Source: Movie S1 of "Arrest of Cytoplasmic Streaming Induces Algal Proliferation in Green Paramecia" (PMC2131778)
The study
The authors use video-microscopy to follow movement of the cytoplasm in the ciliate Paramecium bursaria through the host cell cycle, and ask what its physiological role is. The green cells carry several hundred endosymbiotic algae, which give the cell its colour.

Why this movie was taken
To compare movement inside living cells at two stages of the cell cycle. Carmine powder was added to the culture, and ingested carmine particles serve as markers of flow in the cytoplasm; there is no fluorescent label and no drug treatment is mentioned. It is a single-panel colour light-microscopy movie made of two clips in sequence: first an interphase cell (until about 30 s of playback), then a dividing cell. The strain is not stated (the paper used BWK-4 and KN-21). No clock or scale bar is printed in the two frames seen; playback speed and scale are not stated.

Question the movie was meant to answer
How do the particles inside the cell move in each of the two clips, and does the movement differ between them?

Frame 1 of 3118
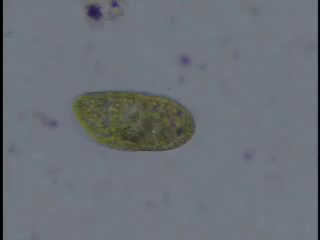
This is a single *Paramecium bursaria*, a ciliate that feeds by phagocytosis while housing several hundred algae. Each alga sits in its own perialgal vacuole, receiving shelter and nutrients from the host and supplying it with photosynthetic sugars. Beating oral cilia drive particles down the gullet, where they are packed into food vacuoles that bud off into the cytoplasm. From other work, cytoplasmic streaming in this species carries food vacuoles around the cell [PMC11839807], whereas most algae are said to stay attached beneath the cortex instead of flowing [PMC9151773]. The cortex with its cilia and trichocysts stays in place. Carmine is indigestible, so the cell's own feeding loads it with tracers, and the experiment asks whether their movement changes between interphase and division.

The cell is now in interphase, according to the background, and its single undivided outline with no equatorial furrow agrees. Algae fill most of the cytoplasm as densely packed pigmented granules. A few dark bodies near the broad, rounded end, probably the posterior, are likely carmine-filled food vacuoles, since similar dark clumps lie in the medium. The paler, alga-poor patch mid-cell may be the macronucleus or the oral region; this frame cannot decide. Nor can one frame show flow: the positions of the dark bodies are the starting point for judging it.

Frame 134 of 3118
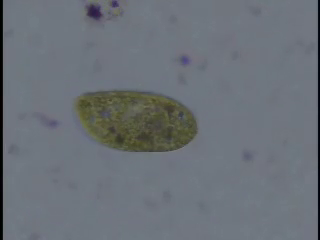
The interphase cell is streaming: its inner cytoplasm circulates inside a cortex that hardly moves. Along one long side, a pair of dark bodies, probably food vacuoles, glides toward the narrower, probably anterior end, and the lower of the two posterior bodies follows, leaving the rounded end. Along the opposite side, another dark patch travels the other way, toward the posterior. The granular cytoplasm around these bodies shifts with them on each flank, so the fluid moves and not only a few vacuoles. These steady, opposing paths form a loop and cannot come from the whole cell's very slight drift. The clearest bodies advance only about a tenth of a cell length.

Not everything travels: the pale central patch stays put, which fits a macronucleus or oral region outside the stream, and the upper posterior body barely moves, perhaps sitting in slower cytoplasm or at another depth. An anterior body also keeps its place for most of the interval; it shares the tint of the carmine outside, so it is probably another food vacuole.

A companion movie of this study shows a nocodazole-treated cell with its contents at rest, so microtubules are probably needed and motors may pull organelles that drag cytoplasm along; these frames cannot test this.

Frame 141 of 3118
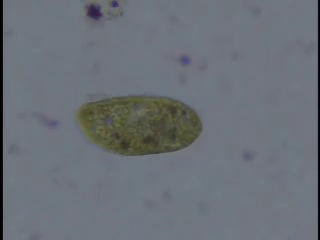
The cell makes a brief lurch, and its contents ride along with it. The whole body shifts about three percent of its length toward the rounded, probably posterior end, moves sideways by about as much and tilts roughly six degrees. The dark bodies near the two ends move differently, but both shifts match this displacement and tilt, so they are not evidence of streaming. Carmine clumps in the medium stay put, which argues against stage movement or bulk flow.

As the anterior margin swings away, a faint fringe of material is left in the medium where that margin lay. Two explanations fit. The cell may have discharged trichocysts there, since *Paramecium* can throw itself sideways that way [PMC8208649], or it may have uncovered debris while a short burst of ciliary beating moved it. If the narrow end is anterior, the axial part of the step is backward, as in a weak avoiding reaction, which calcium entry through ciliary channels triggers [PMC8208649]. Slipping under the coverslip could look similar. The frames cannot decide.

A pale spot beside the central patch is now clearer, perhaps because the cell rolled a little. Streaming probably continues, but this interval is too short to resolve it.

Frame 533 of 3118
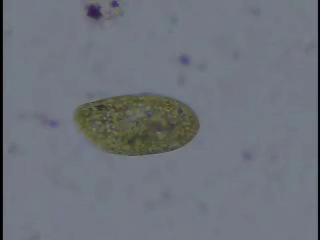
The cytoplasm is circulating as a closed loop: its stream turns around at the narrow, probably anterior end and comes back. A dark body, probably one of the paired food vacuoles followed earlier, travels along its side, rounds the anterior bend and starts toward the posterior along the opposite side. The cell keeps its orientation and shifts only slightly, so rolling or swimming cannot account for this U-turn.

Another dark patch reaches the rounded end and begins to curve inward before it becomes hard to follow, as expected if the stream turns there too. Flow is uneven: dark material on the anterior-bound side lingers near mid-cell before advancing, and one posterior body still barely moves. Vacuoles may differ in depth or in how well they couple to the stream.

The pale central region again stays out of the circuit. Such circulation probably mixes algae, nutrients and food vacuoles faster than diffusion could, though this clip does not test that.

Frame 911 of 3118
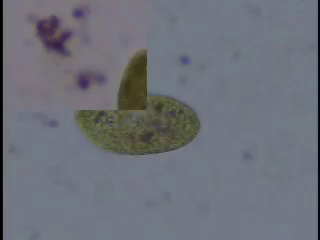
The interphase cell keeps both arms of its stream running at once. The dark body that had rounded the narrow, probably anterior end now rides steadily toward the posterior along its side, covering almost half a cell length. On the opposite side, another dark mass, probably one or more food vacuoles, moves toward the anterior and then bends inward near that end. As it turns, it is drawn out into a streak and ends as a loose cluster. The stream may be stretching or separating clumped vacuoles where it bends; vacuoles of this species can split while streaming [PMC11839807]. A further dark body lies behind it. The cell holds its position, so this is internal transport, and its persistence suggests continuous driving rather than a brief contraction.

The pale central patch and the small dark body near the rounded end still hardly move, so the stream skirts some regions. Uneven coupling to the driving machinery, or different depths, could explain the contrast.

The partial cell now overlapping it belongs to the second clip, so the two are not in contact. Too little is visible to find a division furrow or judge its flow.

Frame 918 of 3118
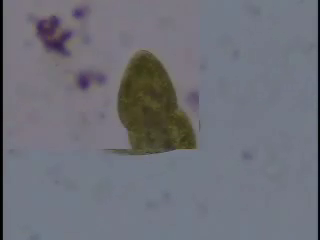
The movie now switches to a different cell, already in division, so this sudden change is not the interphase cell dividing; only a sliver of that cell still shows. The new cell is constricted on both sides between a tapered upper lobe and a partly hidden lower lobe, which fits the transverse cleavage furrow that pinches a *Paramecium* into anterior and posterior daughters. The join is still broad, so the daughters probably still share cytoplasm, and the tilt between lobes suggests the cell is bent or seen obliquely.

Algae pack both visible parts, so each daughter stands to inherit symbionts. A duller, darker patch spans the constricted region. It could be the macronucleus, which in *Paramecium* elongates across the division plane before being pinched in two, or algae and vacuoles overlapping in depth.

Too little time has passed in this clip to judge flow, so these positions are the baseline for the dividing cell.

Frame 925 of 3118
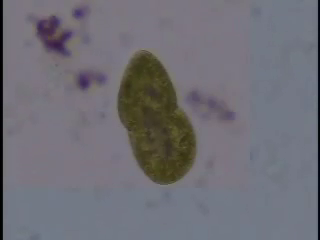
The dividing cell is now visible whole, because the clip change has finished uncovering it, not because it grew or moved. Its furrow lies near mid-length, separating two similar-sized lobes, as expected for the roughly equal transverse fission of *Paramecium*. The waist is still almost nine-tenths as wide as the lobes, so cleavage is probably at an early stage, with a broad cytoplasmic connection between the future daughters. The two indentations are offset, which fits a bent cell or an oblique view.

Algae fill both lobes, especially along the flanks. The duller zone runs along the axis through the furrow and well into the lower lobe. An elongating macronucleus would lie there, but this zone is about as dark as the alga-packed flanks, whereas the central patch that might have been the macronucleus in the interphase cell was paler than its surroundings. Alga-poor cytoplasm with food vacuoles above or below is at least as likely, and the darker spots along it favour that.

The outline and the dark patch in the upper lobe keep their positions, but this interval is too short to tell halted streaming from slow streaming.

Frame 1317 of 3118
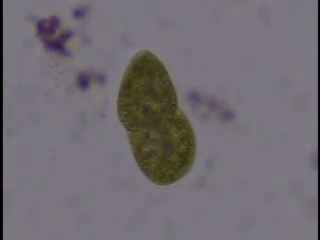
The dividing cell shows no sign of the circulating stream seen in interphase. Its dark bodies, probably food vacuoles, shift only locally: the clearest one in the lower lobe stays near the axis, and a smaller one just below the furrow holds its place, while the dark patch in the upper lobe blurs without travelling. Over a similar number of frames, the interphase cell carried a body almost half its length. The granular cytoplasm is just as still, with average displacement about a tenth of the interphase rate, close to the limit of what can be resolved. If both clips play at the same speed, streaming has stopped or become very slow. Small changes among the algae and vacuoles suggest residual jostling or shifts in depth.

The streaming machinery may be switched off as microtubules are reorganised for division, though these frames cannot show that. The furrow does not visibly deepen, and the waist remains wide, so physical blockage by the furrow is an unlikely cause.

The axial zone is now patchier in the lower lobe, as expected if separate vacuoles or gaps between algae make up part of it.

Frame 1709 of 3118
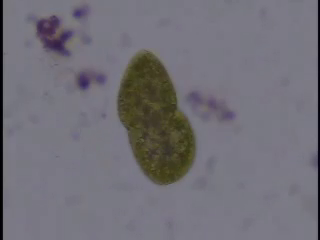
The dividing cell's cytoplasm remains stalled. The dark patch in the upper lobe and the darker bodies in the lower lobe stay in their own neighbourhoods, with only local shifts and changes of shape, and none crosses the waist or follows the cell edge. A second interval about as long as the first makes a brief pause in streaming less likely. Small rearrangements continue, so the cytoplasm is probably still fluid but lacks coordinated driving. The sharper lower-lobe detail at the end partly reflects a focus change, since carmine outside sharpens too.

The furrow has not visibly deepened and the dull zone still spans it, so cleavage is slow compared with this clip, and streaming is absent while the passage between the lobes is still wide. A still cytoplasm might help divide nuclei and algae between the daughters, or give algae a steadier setting in which to multiply; no algal division can be resolved here.

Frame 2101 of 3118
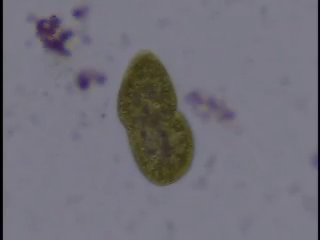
The dividing cell's cytoplasm is still not circulating, through a third interval of similar length. The small dark body just below the furrow, beside the axis, can be followed for most of the interval and ends close to where it first became clear; another, deeper in the lower lobe, also stays local. Neither is carried through the waist or along the cell edge, so the arrest looks like a sustained state of this dividing cell.

Small changes among the inclusions show local movement or shifts in depth without a shared direction. The dark material on the lower lobe's axis now looks like a lengthwise streak reaching toward the furrow, but it has switched between streak and separate patches, so this is not clear elongation. A row of food vacuoles is the likelier reading. Between this streak and the small dark body lies a paler, alga-poor area that could equally be macronucleus or cytoplasm with few algae; without a nuclear stain this stays open.

The furrow has not measurably deepened and the passage stays wide, again suggesting that loss of coordinated driving, rather than a closing waist, keeps the cytoplasm still.

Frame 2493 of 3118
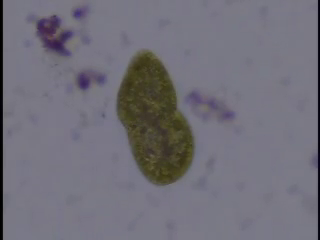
The dividing cell's cytoplasm remains without circulation through a fourth interval of similar length. The small dark body just below the furrow stays beside the axis, and the dark axial streak in the lower lobe fades and sharpens but keeps to the same region. Neither moves through the waist or along the flank. The mottling of algae and inclusions changes in both lobes without a common direction, so the interior is probably still fluid enough for local jostling, although shifts in depth or focus would also alter this pattern.

The dull zone still runs from the waist into the lower lobe. Its persistence does not identify it: stalled food vacuoles would stay put just as a macronucleus would, and the zone remains no paler than the flanks at the waist.

The furrow keeps its depth and the outline does not change. The daughters still appear broadly joined, so the arrest accompanies a stage of division that advances too slowly to see here.

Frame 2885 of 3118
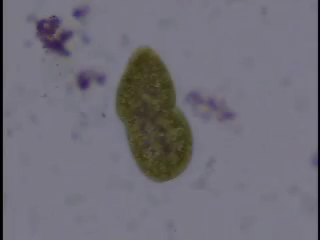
The dividing cell still shows no circulating stream in this fifth interval. Dark inclusions in the lower lobe change shape and separate locally, but none can be followed through the waist or around a flank. The small body just below the furrow stays beside the axis for about the first half of the interval, then becomes too faint to identify with confidence. The cytoplasm across both lobes again shows no shared direction once the cell's own drift is removed. Local jostling and changes in depth could both produce this pattern.

The whole cell creeps about two percent of its length toward the tip of the upper lobe while carmine outside stays put. Both ends shift equally, so this is drift or weak ciliary propulsion, not elongation before separation. If cilia cause it, the cortex remains active while the interior is stalled.

The lower axial streak now breaks into several patches, favouring vacuoles or gaps between algae there over one continuous macronucleus; the dull material at the waist remains unidentified. The furrow has not measurably deepened.

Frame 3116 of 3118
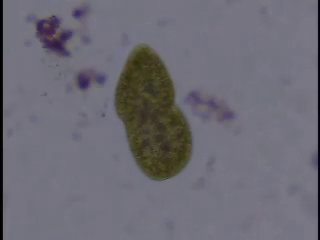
The dividing cell ends the movie with its cytoplasm still not circulating. Two dark bodies side by side deep in the lower lobe, probably food vacuoles, can be followed throughout and keep their spacing, moving little beyond the cell's own slight drift toward the upper tip. At the interphase pace, this interval would have carried a body roughly a quarter of a cell length. Their persistence as separate bodies further favours vacuoles over a continuous macronucleus in this region.

The dark patch in the upper lobe, which lies well above the furrow and has kept to that place since this clip began, becomes more distinct. It is sharpened by a small change in depth or focus, since carmine outside also sharpens and nothing is seen travelling there. The furrow remains about as deep and the waist broad.

The movie thus contrasts looping transport in one interphase cell with local jostling in one dividing cell. Loss of microtubule-based driving is a plausible cause, but neither that nor any benefit to algal multiplication is tested here, and the comparison assumes equal playback speed.

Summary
*Paramecium bursaria* houses algae in its cytoplasm and packs ingested carmine into food vacuoles, so dark bodies serve as flow tracers. No clock is printed; times are frame numbers, with the clip change at about 30 s of playback, which implies roughly 30 frames per second.

In the interphase cell (frames 1 to about 911), cytoplasm circulates inside a nearly stationary cortex. Opposing streams run along the two flanks by frame 134, and the granular cytoplasm moves with the dark bodies. By frame 533 a dark body has rounded the narrow, probably anterior end, and by 911 it has travelled almost half a cell length toward the posterior. Another mass is drawn out and loosened as it turns at that end. A brief lurch near frame 141 moves the whole cell without ending the circulation. The central pale patch and one posterior body largely stay out of the stream.

The second cell (frames 918 to 3116) is furrowed, with a broad waist. Its inclusions only shift locally, and the furrow does not measurably deepen. A companion movie shows a nocodazole-treated interphase cell also at rest, so microtubules are probably needed for streaming; their loss at division is plausible but untested here.

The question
In interphase, particles travel along the cell periphery in a loop, toward the anterior on one side and toward the posterior on the other (frames 134, 533 and 911). In the dividing cell, they jostle within their neighbourhoods and share no direction; none is seen crossing the waist or following a flank (frames 925 to 3116, especially 1317, 2101 and 3116). Averaged over each interval, the dividing cell's contents move about a tenth as fast or less, near the limit of detection. The movement therefore differs. The movie answers clearly for these two cells, but only partly for the cell cycle. It shows one cell per stage, not the stopping or restarting of flow, and the comparison assumes equal playback speed. Very slow flow and changes in depth cannot be excluded. It does not test physiological role.

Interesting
1. Streaming is absent while the waist is still nearly nine-tenths as wide as the lobes (frames 925 to 3116). The arrest may therefore be an early, regulated step rather than a blockage by the furrow. I am fairly sure of the observation, not the cause. Following single cells from before furrowing until separation, with microtubules labelled in samples fixed at each stage, would test this.

2. In interphase, one posterior body and the central pale patch barely move beside the stream, and flow is about twice as fast in the anterior part as in the posterior part (frames 134 to 911). Slow zones or anchored organelles could make mixing uneven. I am moderately sure, because depth is unresolved. Three-dimensional particle tracking with a nuclear stain would separate these explanations.

3. In both cells the algal pigment is strongest along the margin and weaker inside, so this layering is not special to division. From other work, most algae attach beneath the cortex, and mutants lacking this attachment pass algae unequally to their daughters [PMC9151773]. Yet in interphase the granular cytoplasm a little below the margin moves, while the outermost layer lags (frames 181 to 907), so some algae may ride the stream. Confidence is low, because algae are not resolved singly. Confocal tracking of algal autofluorescence in both stages, with algal counts per daughter, would test it.

